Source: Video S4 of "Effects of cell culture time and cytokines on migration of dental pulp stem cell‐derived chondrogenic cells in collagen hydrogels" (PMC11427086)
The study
The authors differentiate human dental pulp stem cells into chondrogenic cells as pellets, dissociate the pellets, seed the cells in collagen hydrogels or on culture dishes, and track their movement by time-lapse microscopy under different culture conditions.

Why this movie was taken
It is an example from the comparison of cells inside a soft type II collagen hydrogel with cells on a stiff dish coated with type II collagen. The caption places this one in the gel; the main text numbers the gel and dish videos the other way round, so the substrate is not fully certain. No cytokine is described for this comparison. Single panel, greyscale, no fluorescent marker described; the blue mark is the tracked path of the cell. Recording was made after 1 day of culture, at 37°C and 5% CO2, one image every 5 min for 3 h (36 frames here). No clock or scale bar is visible in the frames supplied.

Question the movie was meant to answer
How do the cell body and its processes behave over time, and what path does the cell take?

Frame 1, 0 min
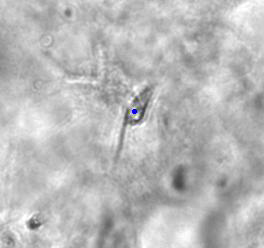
The subject is a single chondrogenic cell, derived from human dental pulp stem cells and freed from its pellet a day earlier, now settled among type II collagen. Mesenchymal cells of this kind usually move by extending actin-driven processes, gripping collagen through integrins, and using myosin II contraction to pull the body and nucleus forward while rear adhesions release. In a soft fibrous gel, fibres yield to that pull and their pores can hold back the nucleus, so protrusion need not become travel. The experiment asks how body and processes are coupled here, compared with a stiff collagen-coated dish.

The cell is already spread and polarised: its compact body tapers at one end, and from the opposite end a single thin, straight process about as long as the body runs out into the matrix. That straightness suggests it is anchored and under tension, though one frame cannot show whether it is a probing leading extension or a trailing tail. Faint streaks running alongside body and process may be collagen aligned by traction, or only optical fringes. Blurred objects lying at other depths fit a three-dimensional gel, as the caption says, without proving it. The track is still a single point, so no direction of migration is established.

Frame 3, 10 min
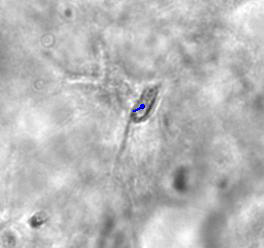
The cell body begins to shift away from its long process, toward its tapered end, which now looks like the provisional front. Its tip and rounded rear advance together over both intervals, so the body moves largely as a unit. The step is well under one body length, and it exceeds the slight shift shared by surrounding objects, so at least part is true displacement.

The process remains attached and becomes thinner and fainter, with its outer part slightly bent. This favours a trailing tail over a leading probe, although tilting out of focus could also make it fade. Probably the front is gripping collagen and actomyosin contraction is pulling the body forward while rear adhesions still hold. If so, tail release could limit further progress. No new process is clearly visible at the front, and a 10-minute step does not yet show persistent migration.

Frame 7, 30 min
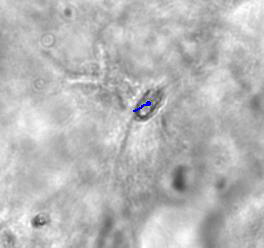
The cell keeps moving toward its front, but more slowly: its body covers less ground in these 20 minutes than in the first 10, while surrounding objects stay nearly still. The rear advances at least as far as the front, so the body becomes shorter and broader and swings slightly away from the line of its tail. Probably myosin II contraction is drawing the rear up while the front holds, with adhesion or matrix pores ahead limiting the next step.

The single tapered front gives way to a blunter, uneven edge, briefly forked at 15 minutes. This could reflect small competing protrusions, but the edge is partly out of focus and no long new process is resolved.

The tail's outer part stays in place as its base follows the body. It becomes paler near the body but does not measurably thin, and its outer part stays distinct. This supports an anchored trailing process more than one being drawn out into a thread. It has neither clearly detached nor snapped back, so slow rear release could be braking the cell.

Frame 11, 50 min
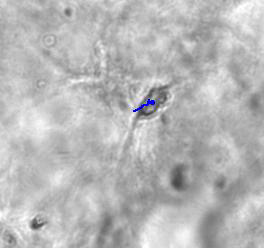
The cell now rebuilds a pointed front while its body advances only a little. From 40 minutes one corner of the blunt leading edge draws out into a tapered tip, and by 50 minutes a rounded bulge has appeared beside it. Probably actin-driven protrusion is becoming focused at one site, with the bulge either a second small protrusion or a bleb. The tip lines up with a faint thread ahead that was already there before it sharpened. This could be a collagen fibre guiding the cell or a fine process it had already extended.

The tracked centre sidesteps, partly returns, then moves slightly forward, so protrusion is outpacing travel. The rear meanwhile narrows into the tail, whose outer part still holds its place, and the body lengthens between the two ends, as expected if both are gripping and contraction is pulling against them. The tail's contrast rises and falls from one image to the next without thinning or shortening, so its paleness probably reflects small changes of focus, and it remains a continuous, anchored process.

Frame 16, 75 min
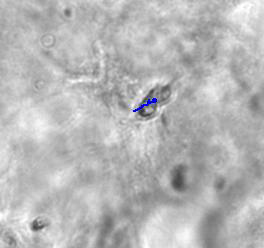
The cell lets go of its rear anchorage and retracts its tail, but this brings little forward travel. At 55 minutes the tail still has nearly its full length, with a dark, blunt outer end; by 60 minutes only a stub remains, and by 65 the rear is rounded. Losing about half a body length of tail within one five-minute interval fits adhesion failure followed by elastic recoil and actomyosin contraction. No remnant is seen along its old course at 60 minutes, although a detached strand lifted out of focus could be missed. Small granules near the former tail by 70 minutes could be membrane left behind, or existing material coming into focus.

The body hardly moves during release and gains almost nothing by 75 minutes, so the tail was not its main brake, as earlier notes suggested it might be. Weak traction at the front or resistance from matrix pores is more likely.

The front draws out along the faint thread through 65–70 minutes, then its base swells into a rounded lobe. A shallow waist now separates this from the bulky rear, possibly because cytoplasm moves ahead of a lagging nucleus, though the nucleus is not identified.

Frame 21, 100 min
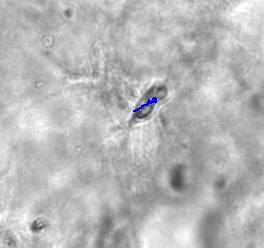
The cell now seems to protrude from its former rear while its front stops advancing, so it becomes bipolar rather than exploiting the release of its tail. At 80 minutes a short knot stands just beyond the rounded rear; by 85 a thin shaft reaches about three-quarters of a body length, and it gains little more by 95. It lies about 25 degrees off the old tail's line and appears after that tail had gone, which favours new protrusion over drag on an old process. Actin assembly has probably restarted there as the front lost dominance. Because nearly all the extension falls in one interval and crosses an area that was already bright, a fine process tilting into focus is also possible.

The pointed front shortens after 80 minutes into a rounded lobe that draws back slightly, and the thread ahead becomes hard to see, weakening the idea of sustained guidance along it. The waist smooths out as the body becomes a spindle, and the tracked centre only wavers in place. By 100 minutes the rear has stretched into a darker cone, the shaft's outer part has faded, and a short dark segment has appeared close beside its line. The rear is probably under tension, but this is not yet reversed migration.

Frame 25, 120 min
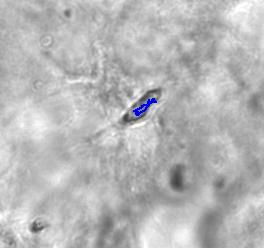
The cell now reverses polarity and moves back toward its former rear. After a pause to 105 minutes, the cone there pushes outward and broadens, while the rounded lobe at the old front draws back, flattens into a tapered end by 115 minutes and merges into a smooth spindle by 120. The two ends shift the same way while surrounding objects barely move, so the body is truly travelling, though by only a fraction of its length; the new front advances farther than the new rear follows, so it also lengthens.

Beyond the new front, a dark tip moves outward at every step from 100 to 120 minutes, about half a body length in all, and by 120 a thin shaft trails back from it toward the body, about three-quarters of a body length long. Its steady progress, on a line slightly beside the earlier shaft, favours a newly growing process over the old one simply returning to focus. Probably it is gaining a grip on collagen, and actomyosin draws the body after it while adhesions at the old front release.

The tracked point returns almost to its start, as does the centre of the cell's outline, so net displacement over two hours is small. The point's jump by 110 minutes is several times the outline's shift, so it may partly reflect cytoplasm or nucleus moving inside the cell, or where the point was placed.

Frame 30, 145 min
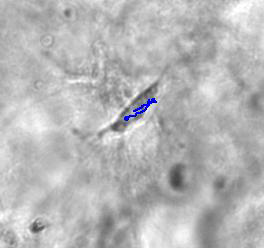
The cell keeps moving in its reversed direction, but mainly by stretching between two ends. The leading process thickens and becomes continuous with the body from 125 to 135 minutes, and the body's front flows into its base, with the clearest step at 130–135. Probably the process is holding collagen while actomyosin draws cytoplasm into it.

The rear does not follow. It sharpens from 125 minutes and by 135 trails a thin, straight thread reaching beyond where the body ended at 120, so the thread cannot simply be tail drawn out behind the advancing cell. It runs from the old front but on a steeper line than the thread that front had pointed along, and its far end stays in place from 130 to 145 minutes. It may be a lingering attachment of that end or a different collagen fibre pulled taut. The cell resembles its opening state, with body and tail under probable tension.

By 145 minutes the advance slows, and the cytoplasm at the process's base swells into a dark lobe. The process's near shaft shortens slightly and a dark spot appears farther out, perhaps a swollen or branching tip. The tracked point has now passed its starting position, giving a small net displacement opposite to the initial movement; the centre of the outline has passed its own start by less.

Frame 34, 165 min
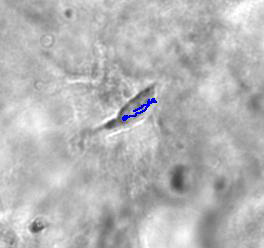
The cell now works mainly at its two ends: it loosens its hold at the rear and feeds material into the leading process, while the body advances very little. The rear thread shortens and fades from 150 minutes and is gone by 160–165, leaving a short point that has drawn in only slightly. This suggests gradual release without strong recoil, although a taut fibre or process drifting out of focus would look similar.

At the front, a dark lobe narrows and slides into the base of the process, most clearly between 160 and 165 minutes, while the body behind it broadens and a neck forms between them. Probably actomyosin is pushing or pulling cytoplasm forward while the nucleus, which is not identified, lags at a tight point in the matrix. The process's far end looks irregular and forked at 160 minutes, supporting a branching tip that probes several contacts. The tracked point mostly wavers, so releasing the rear again brings little travel.

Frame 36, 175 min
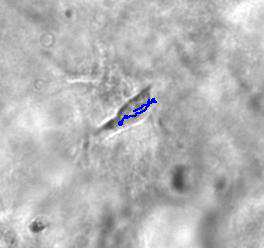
The cell now brings its rear along as the front advances, so stretching becomes modest travel. The rear point draws in steadily over both intervals while the lobe at the base of the leading process broadens into a wedge reaching farther along it. The neck becomes less marked, so the tight point suggested earlier was probably temporary or yielding. Most likely actomyosin is moving cytoplasm forward after the rear lost its hold.

The process's outer part turns sharply off the cell's axis, with a dark spot farthest out at 170 minutes and closer in by 175. This fits a side branch that probes and partly retracts, perhaps along another fibre, though the faint connection could be shifting in focus.

By the end of the recording, the cell has moved out along its long axis, reversed and passed its starting point. The tracked point ends about a third of a body length from its start, but the centre of the cell's outline only about a fifth: the point now sits near the neck at the cell's front, so the drawn path exaggerates how far the body came back. Its processes extended and retracted repeatedly with only loosely coupled body movement; whether gel softness or confinement causes this cannot be judged from one cell.

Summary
A mesenchymal cell of this kind is known to move by pushing out actin-driven processes, gripping collagen through integrins, contracting with myosin II and releasing its rear. Here these steps occurred but rarely added up to travel. From 0 to 30 min the body advanced away from an anchored tail, then slowed and rounded up. It rebuilt a pointed front from 40 to 50 min while creeping forward. The tail collapsed to a stub between 55 and 60 min, yet the body hardly gained ground. At 80–85 min a process appeared at the former rear, while the old front blunted and drew back; a dark tip then moved steadily outward there from 100 to 120 min. The body reversed between 105 and 120 min and stretched along this process to 145 min, with a thin thread behind it. The thread disappeared by 160–165 min, and the rear drew in modestly by 175 min. Adhesion, contraction and matrix resistance probably set this rhythm, but none was measured.

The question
The movie answers the descriptive question clearly for the body and path, but only partly for the processes. The cell takes an out-and-back path: it moves away from its tail (0–30 min), creeps on to about 55 min, wavers in place (55–105 min), reverses (105–145 min) and passes its start by 175 min. The tracked point ends about a third of a body length beyond its start, the centre of the cell's outline about a fifth, because the point shifts toward the new front. The body alternates between compact (30 min) and spindle-shaped (145 min). Processes extend and retract at both ends, best seen at 55–60 and 100–120 min, without matching body travel. Defocus obscures their tips and branches.

The layered, blurred surroundings match the paper's other gel movie (Video S3) and not its two dish movies, which supports the caption's gel over the main text's numbering. In that gel movie another cell travels persistently, ending about seven times as far from its start as this one if the magnification is the same, and a cell on the dish (Video S2) also reverses. So neither poor travel nor reversal can be assigned to gel softness from these examples.

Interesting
First, the new process appeared 20–25 min after tail retraction, at the same end but about 25 degrees off the old tail's line. In fast-moving cells in 3D matrix, low membrane tension at the rear promotes RhoA-driven retraction and persistence (PMC6863396); here the end that retracted later became the front. Release of tension, or recycled tail membrane and actin, may permit protrusion there. The sequence is clear, although growth to 85 min could be partly refocusing; causation is a guess. Laser-cutting the tail while imaging an actin reporter and Rac activity would test it.

Second, losing the tail (55–60 min) and later the rear thread (150–165 min) gave little immediate advance, and a waist or neck was present each time. The nucleus may be lagging in a tight pore: fibrosarcoma cells in collagen slow while the nucleus deforms into a pore and speed up as it recoils (PMC6627020). Confidence is low to moderate, since no nucleus is identified. A nuclear dye, collagen reflection imaging and gels of different pore size would test this.

Third, the return path ran close beside the outward one, and thin threads extended from the cell's ends, though the thread ahead of the first front and the later rear thread lay on different lines. The cell may follow collagen it has aligned, or simply pre-existing fibres. Confidence is low; tracking fibres and beads before and after reversal, with and without myosin inhibition, would distinguish these.

